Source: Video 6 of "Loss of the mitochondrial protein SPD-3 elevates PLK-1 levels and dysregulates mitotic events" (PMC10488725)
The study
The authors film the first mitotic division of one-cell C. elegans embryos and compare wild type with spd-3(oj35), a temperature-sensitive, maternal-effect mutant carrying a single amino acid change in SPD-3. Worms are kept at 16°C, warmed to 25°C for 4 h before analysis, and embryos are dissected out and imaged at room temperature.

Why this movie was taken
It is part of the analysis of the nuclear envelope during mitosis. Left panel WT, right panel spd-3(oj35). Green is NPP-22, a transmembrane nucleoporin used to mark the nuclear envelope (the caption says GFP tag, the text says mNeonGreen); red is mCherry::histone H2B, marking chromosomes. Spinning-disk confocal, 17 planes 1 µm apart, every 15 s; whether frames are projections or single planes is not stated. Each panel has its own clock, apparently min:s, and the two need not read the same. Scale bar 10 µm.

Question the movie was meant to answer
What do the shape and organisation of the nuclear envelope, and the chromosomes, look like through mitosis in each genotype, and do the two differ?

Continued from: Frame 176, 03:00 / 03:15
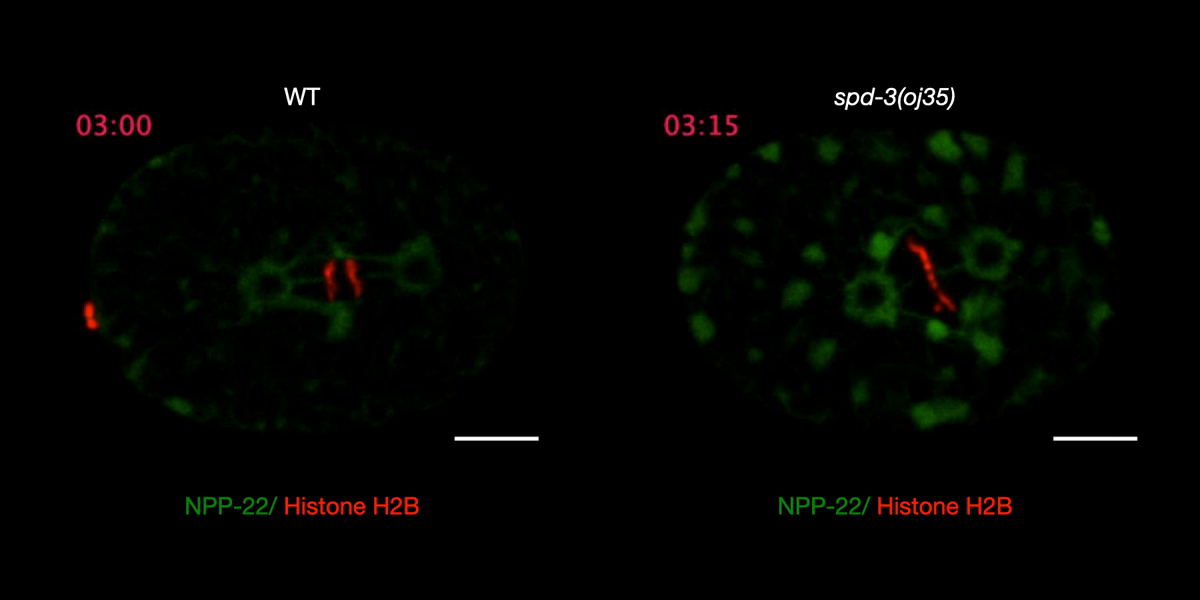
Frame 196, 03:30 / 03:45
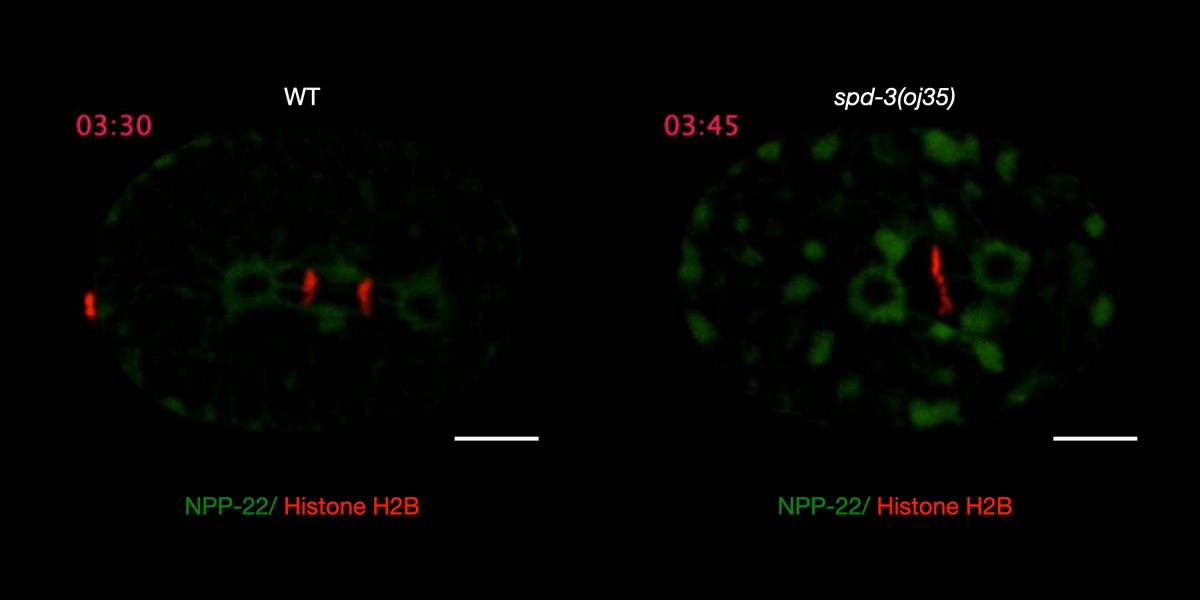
The wild-type zygote is separating its chromosomes mainly by lengthening the spindle. The H2B sets move from about 3 to 5.4 and then 7 µm apart, fastest in the first 15 s, while the ER-ringed centrosomes go from about 18 to 21 µm apart. Each set closes on its pole by under 1 µm, matching other work in which anaphase B dominates. Between 03:15 and 03:30 the posterior pole swings about 5 µm sideways while the anterior pole stays nearly in place, probably spindle rocking driven by cortical dynein. NPP-22 membrane still flanks the midzone, but no new rims enclose the chromosomes yet.

The mutant is still in metaphase, improving its alignment. Its bent line straightens and shortens to about 8 µm, takes in the nearby chromosome dot, and stands nearly perpendicular to an axis now about 12° off. Its poles have stopped closing and hold at 15 µm. A slight step midway probably marks the parental boundary. The sets joined only 15–30 s ago, against 60–75 s of joined plate before wild-type anaphase, so late joining could account for the late anaphase. A checkpoint that waits for the last attachments would give the same timing, so this does not argue against one.

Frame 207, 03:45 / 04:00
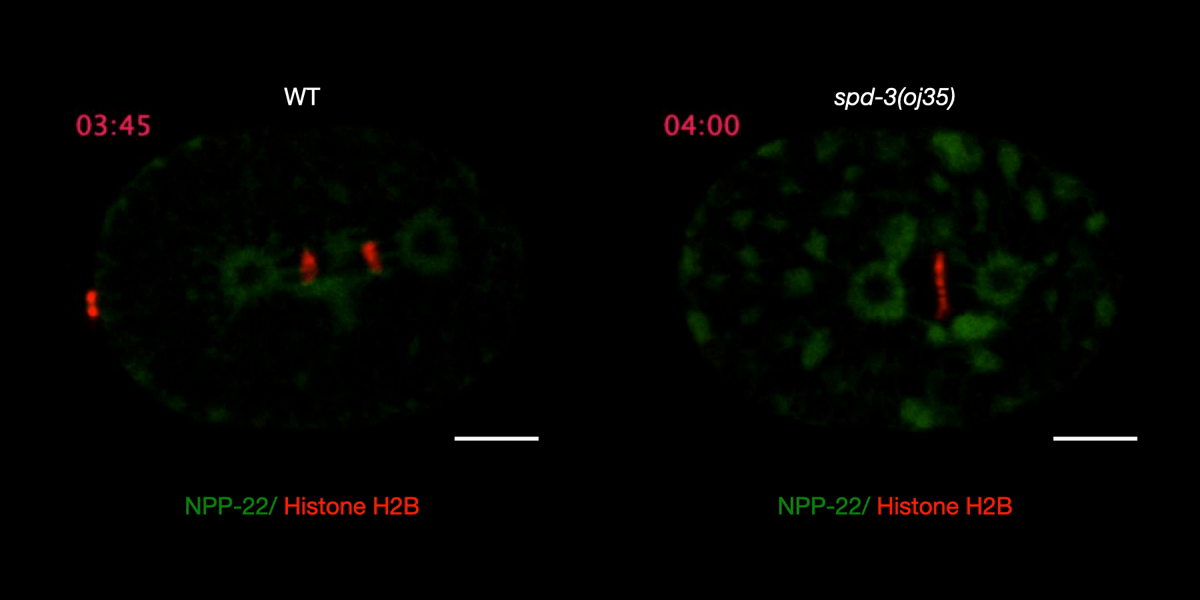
The wild-type zygote is rocking its posterior spindle pole as anaphase B continues. In 15 s this pole crosses the long axis, moving about 7 µm sideways, while the anterior pole shifts by only about 1 µm. This strengthens the earlier rocking reading; in other work, cortical dynein pulls the poles in turn, more strongly at the posterior. The centrosomes move to about 22 µm apart and the H2B sets to nearly 8 µm, with no shortening of the chromosome-to-pole distances. NPP-22 membrane beside the midzone now has a tail on the side the pole left, probably ER trailing the swing. Faint NPP-22 has appeared at one end of each H2B set, 45 s after the split, possibly the start of envelope reassembly, but no rim encloses either set.

By 04:00, the mutant zygote has smoothed its H2B plate into one straight line, still about 8 µm long, with the step at the presumed parental boundary gone. Its spindle is within about 5° of the long axis and stays near 15 µm, without anaphase separation. Its coarse NPP-22 patches have shifted and changed outline, so they are dynamic, yet remain far larger than wild type's. At 30–45 s after joining, its plate has not yet lasted as long as wild type's did.

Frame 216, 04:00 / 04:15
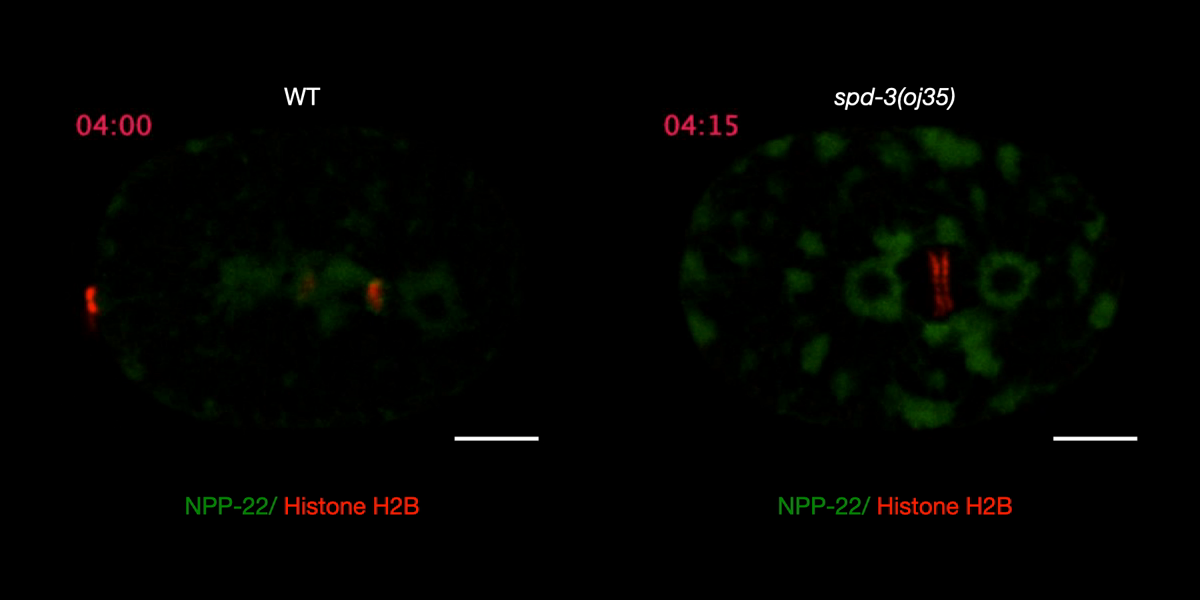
The mutant zygote has entered anaphase: its H2B plate has split into two nearly parallel lines about 1.2 µm apart, each 7–8 µm long, so sisters are separating along the whole length. Its parental sets joined 45–60 s earlier, no longer than the 60–75 s from joining to anaphase in wild type. The 75 s delay therefore arose before or during congression. The spindle checkpoint may have acted in that period, making anaphase wait for late attachments, but this movie does not test it. The spindle is almost on the long axis and has begun to lengthen, from 15 to nearly 16 µm. Large NPP-22 clumps flank both ends of the chromosomes, but no membrane is evident between the sister sets.

In wild type, the posterior pole swings back about 7 µm across the long axis, confirming repeated rocking. The H2B sets are about 8 µm apart, but the anterior set and its pole have blurred, probably because the spindle tilts out of a thin section. NPP-22 now spreads around the posterior set, strengthening the case for envelope reassembly, though no clear rim has formed.

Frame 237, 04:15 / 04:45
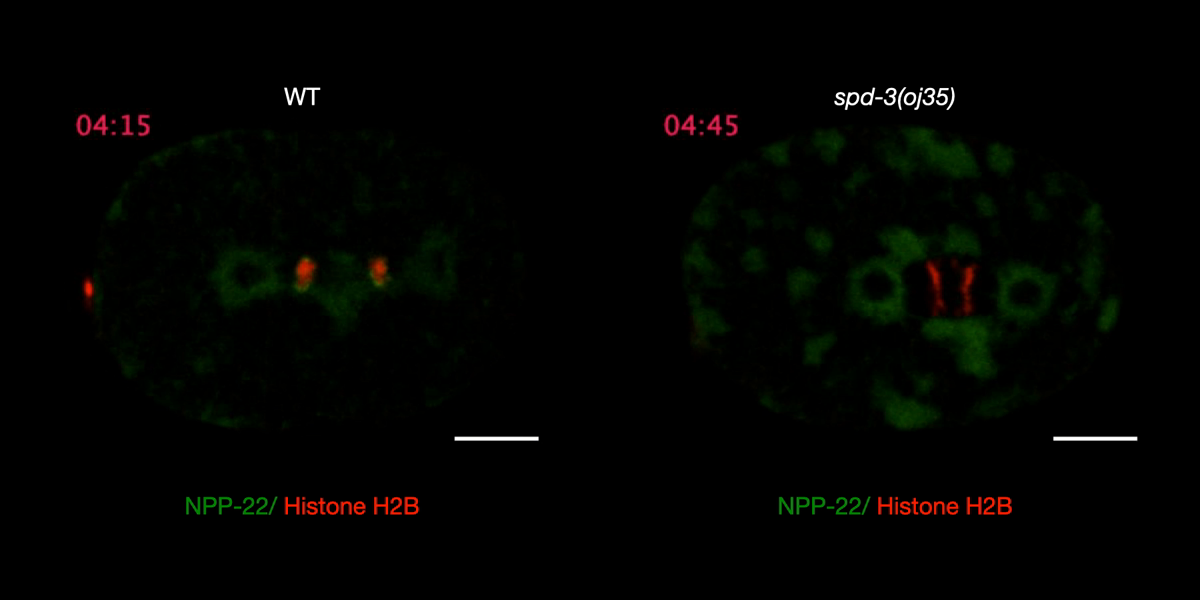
The mutant zygote is pulling its chromosomes apart, mainly by lengthening its spindle. The H2B sets move from about 1.2 to 2.8 and then 4 µm apart in 30 s, while the ER-ringed centrosomes separate from about 15.7 to 17.5 µm, mostly through posterior movement of the posterior one. Chromosome-to-pole distances shorten only slightly, so anaphase B dominates here too, though separation is slower than in early wild-type anaphase. The posterior pole shifts only 1–2 µm sideways, so rocking is also weaker so far, perhaps from reduced cortical pulling. Both sets bend, with one pair of ends leading, and faint H2B lingers between them, possibly lagging chromatin. Large NPP-22 clumps still flank the midzone, with no rims on the chromosomes; wild type lacked them at this stage too.

In wild type, NPP-22 now fringes both compact H2B sets, nearly 9 µm apart, strengthening the case for envelope reassembly. Its posterior pole swings back about 5 µm, continuing the rocking.

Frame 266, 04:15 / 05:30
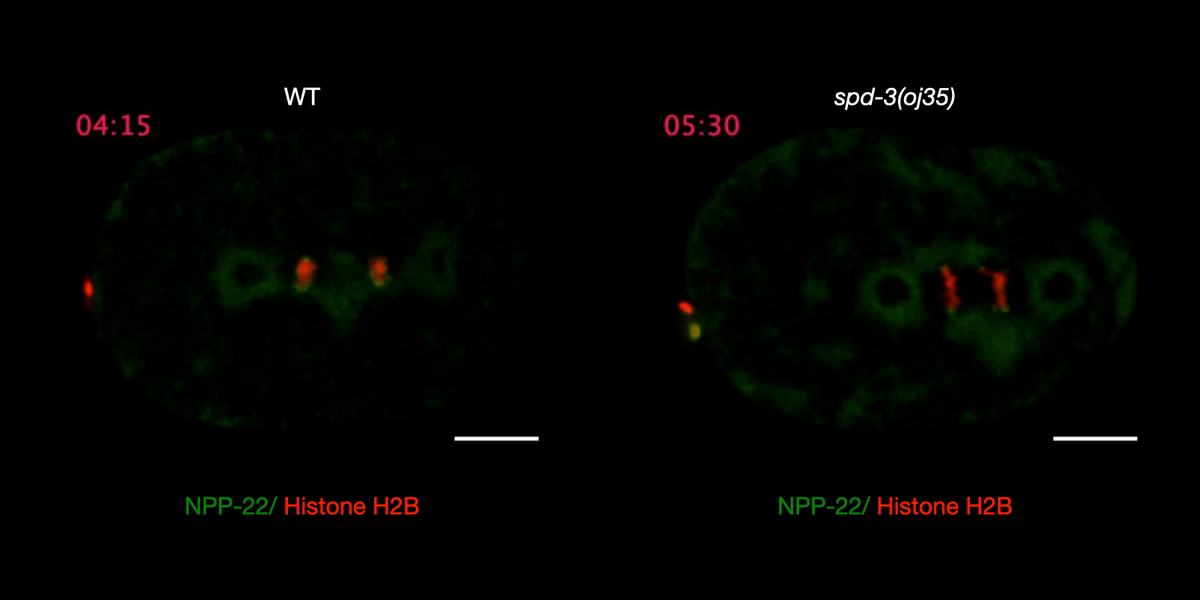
The mutant zygote is still in anaphase B and is starting to rebuild its nuclear envelopes. Its H2B sets separate steadily, from about 4 to 6 µm in 45 s, while the poles part from about 18 to 20 µm and chromosome-to-pole distances stay near 7 µm. Over the first 75 s after the split, its poles move apart at about 3.4 µm/min against 4.2 in wild type, so elongation is only modestly slower. The chromosomes lag more: the 45 s that take wild-type sets from about 3 to 7.6 µm apart take the mutant's to 5.4 µm. The clearest difference is rocking, with the posterior pole shifting by only 1–2 µm, perhaps because of weaker cortical pulling or a stiffer midzone.

By 05:15, NPP-22 spots dot the ends of the H2B sets, about 60 s after anaphase onset. Recruitment therefore begins near wild type's 45–60 s, but at 75 s it is still confined mainly to the tips, whereas wild type's compact sets were fringed on most sides by then. Mitotic exit probably starts reassembly on time, with spreading slower along these longer, flatter sets. The lingering H2B now looks like an arm trailing from the posterior set.

By 05:30, the coarse ER patches are fainter and streakier, perhaps the ER dispersing at mitotic exit. A polar body coming into view confirms the anterior end but means the section changed. Wild type's clock has stopped, so it adds nothing new.

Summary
In the *C. elegans* zygote, two pronuclei open their envelopes while the spindle brings their chromosomes together, and membrane remnants persist around it. At 00:00 both zygotes are in prophase, with intact NPP-22 rims and condensing H2B-marked chromosomes. Wild-type chromosomes approach the junction by 01:00, form one plate by about 02:00 and enter anaphase by 03:00, with the spindle on the long axis. The spindle then lengthens and its posterior pole rocks. NPP-22 begins to fringe the chromosomes at 03:45–04:15.

In *spd-3*, rims open visibly near the centrosomes by about 01:30, but the parental sets stay apart until 03:15–03:30, with one lagging. Meanwhile the poles separate early, from 11 to nearly 18 µm by 02:15, then close to 15 µm as the sets join, whereas wild type's simply lengthen. Spindle rotation also lags. Anaphase begins by 04:15, 45–60 s after joining against 60–75 s in wild type, so the delay of about 75 s arises earlier. Chromosomes then separate more slowly, spindle elongation is about a fifth slower, and there is little rocking. NPP-22 dots the chromosome tips by 05:15, so reassembly starts near the normal time after onset but has spread less by 75 s.

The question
The movie answers partly. In wild type, the envelopes compact, are drawn into a spindle shape around a tight plate, and thin beside it (01:15–02:30). In *spd-3*, they become angular and fragment into disordered strands and clumps while the chromosomes remain in two groups separated by membrane (01:30–02:30). The plate eventually straightens, but is about 8 µm long against 5–6 µm (04:00). The two zygotes clearly differ in organisation and chromosome timing; opening near centrosomes and the start of reassembly look broadly similar. Late joining recurs in mutant embryos of the paper's other movies, with ER, lamin, tubulin or PLK-1 markers, so it is not peculiar to this embryo. Probable thin sections, and wild type ending at 04:15 before closed nuclei form, leave the extent of membrane opening and final nuclear shape unanswered.

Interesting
1. NPP-22 forms patches up to about 4 µm across throughout the mutant cytoplasm, whose total area roughly doubles from 00:00 to 01:30 and which become streaky by 05:30. The paper's movie of the ER marker SP12 shows similar coarse patches in the mutant, so they are very probably ER. Mitotic ER clustering may be exaggerated, perhaps because mitochondria–ER contacts are altered, which is a guess. Test with a mitochondrial marker and electron microscopy.

2. The mutant's poles overshoot to about 18 µm and are drawn back as its sets unevenly congress (02:15–03:30). The mutant in the tubulin movie does the same (18 to 16.5 µm), so tilt is an unlikely cause. In other work such a bump reflects late load-bearing kinetochore attachment (PMC6303103). Membrane still lies between the sets, but a persistent barrier need not stop alignment (PMC7544505), so late attachment delaying membrane opening is the better guess. Image kinetochores and tubulin together, and deplete a checkpoint protein to ask whether anaphase waits for attachment.

3. Delayed rotation and weak posterior rocking could share reduced dynein pulling, possibly through low ATP. The weak rocking is well supported here; the cause is a guess, and the early pole separation shows that pulling is not simply lost. Sever the spindle midzone by laser to measure pole velocities, image dynein and astral microtubules, and measure ATP with a sensor.

